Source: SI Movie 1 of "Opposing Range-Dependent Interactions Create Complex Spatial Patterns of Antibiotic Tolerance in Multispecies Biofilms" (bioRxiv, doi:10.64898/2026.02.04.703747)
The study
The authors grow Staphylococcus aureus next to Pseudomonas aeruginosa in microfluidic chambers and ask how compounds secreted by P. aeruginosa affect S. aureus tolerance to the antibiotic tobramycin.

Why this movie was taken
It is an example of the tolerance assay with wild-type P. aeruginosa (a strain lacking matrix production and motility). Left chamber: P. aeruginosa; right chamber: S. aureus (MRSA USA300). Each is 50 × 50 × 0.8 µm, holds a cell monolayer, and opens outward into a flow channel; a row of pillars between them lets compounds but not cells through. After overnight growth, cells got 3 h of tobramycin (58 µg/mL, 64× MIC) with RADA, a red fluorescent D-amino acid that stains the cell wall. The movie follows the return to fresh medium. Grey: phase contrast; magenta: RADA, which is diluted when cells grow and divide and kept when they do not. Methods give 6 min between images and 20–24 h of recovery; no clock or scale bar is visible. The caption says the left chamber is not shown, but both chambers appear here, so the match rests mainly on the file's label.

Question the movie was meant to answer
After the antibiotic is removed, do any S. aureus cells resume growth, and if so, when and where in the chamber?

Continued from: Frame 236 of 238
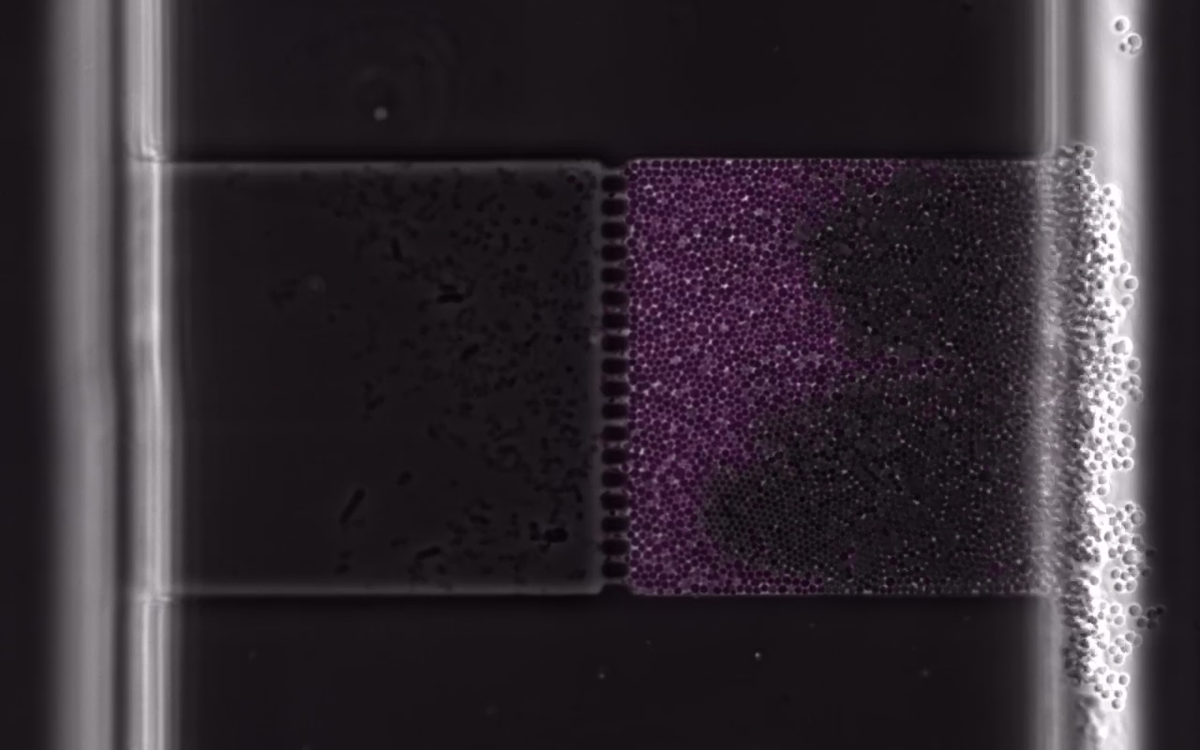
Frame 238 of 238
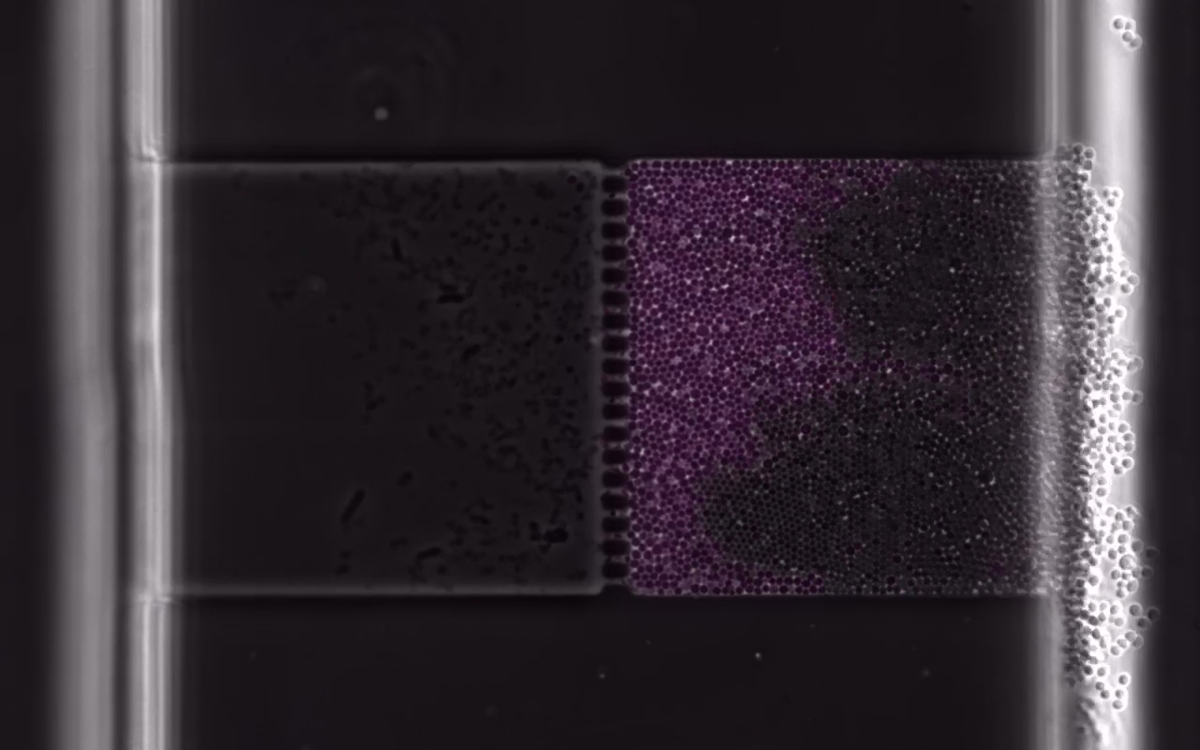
The *S. aureus* survivors are still dividing and exporting cells when the movie ends. In these 12 minutes their inner edges do not measurably advance, as expected for fronts that took about 3 h to move a few cell widths. Flow speeds up toward the mouth: a coccus near the base of the streak moves less than one cell width, one further out moves about two, and faintly labelled cocci at the tip appear to move about three or four. Such a gradient is what growth all along the path produces, and if the same cells are being followed it fits a doubling time of very roughly 40–70 min, so division has not slowed greatly. The bank in the channel keeps rearranging as cells arrive and shed.

No new founder appears by nearly 24 h, and *P. aeruginosa* rods remain unchanged. Some *S. aureus* therefore did recover, early and from sites one third to one half of the way from the pillars to the mouth, while the cocci beside the pillars stayed arrested or dead. Protection was not evidently strongest next to *P. aeruginosa*. This chamber alone cannot show whether the neighbours protected anyone, but the study's companion movies help: *S. aureus* next to *S. aureus* shows no regrowth through its 91 frames, whereas next to a rhamnolipid mutant regrowth is widespread. That pattern fits protection by *P. aeruginosa* partly undone by its own rhamnolipids.

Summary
*S. aureus* and *P. aeruginosa* exchange compounds but not cells through the pillars. Tobramycin corrupts translation, and survivors must probably replace damaged proteins and ribosomes before regrowing. At washout nearly all cocci carry RADA; dividing cells dilute it, while arrested or dead cells keep it. By about 3 h one or two RADA-poor patches appear, and by 6 h three are expanding, doubling about every 40–45 min. New cells can leave only through the mouth, so growth pushes labelled neighbours outward. The two lower lineages reach the channel by about 8 h and the upper one by about 9.5 h. The cleared area then grows slowly, and from about 11.5 to 17.5 h export roughly balances division; after that the inner edges creep toward the pillars until the movie ends near 23.7 h, with about three fifths of the chamber cleared. *P. aeruginosa* never visibly regrows: rods are lost early, and most of the rest fade into ghosts by about 14.5 h. Times assume 6 min per frame.

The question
Yes: a few *S. aureus* resume growth. Three founding sites appear about 16, 21 and 26 µm from the pillars in the 50 µm chamber, the first one or two by frame 31 (about 3 h) and all three by frame 61 (6 h). Frames 86–116 show their descendants reaching the mouth and merging. No separate founder is evident later, including beside the pillars, through frame 238. For this chamber the answer is clear on whether, when and roughly where. It is partial on survivor number, because a patch could have several founders and later awakenings inside cleared areas would be hidden. Retained RADA cannot separate dormancy from death. Companion movies support protection by *P. aeruginosa*: an *S. aureus*-only pair shows no regrowth through its 91 frames (about 9 h if the interval is the same), and the study reports none in 65 of 68 such chambers against regrowth in 26 of 29 beside *P. aeruginosa*. Beside the rhamnolipid mutant, regrowth is far more widespread.

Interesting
1. No founder lies within 15 µm of the pillars, although *P. aeruginosa* products should be strongest there. Two opposing secretions may explain it: HQNO limits tobramycin uptake, while rhamnolipids promote it (PMC5720819). In the rhamnolipid-mutant movie some patches do arise within about 5 µm of the pillars. Confidence is low with three sites in one chamber; map founders across many chambers and image membrane potential and labelled tobramycin before washout.

2. Many *P. aeruginosa* rods stay phase-dark for hours after washout, then fade in place. This suggests delayed lysis from tobramycin damage, which could release compounds toward *S. aureus* and end secretion during recovery. I am fairly sure of the fading, less of its cause; add propidium iodide and a cytoplasmic fluorescent protein.

3. Label-retaining cocci in the lower mouth corner are larger than regrowing ones. Most were already large by frame 31, and cocci near the mouth are also large in the *S. aureus*-only chamber that never regrows, so size probably reflects growth conditions near the channel before or during treatment and is no sign of recovery. Confidence is moderate; track single-cell size from before treatment and pulse a second D-amino acid during recovery, alongside a viability dye.

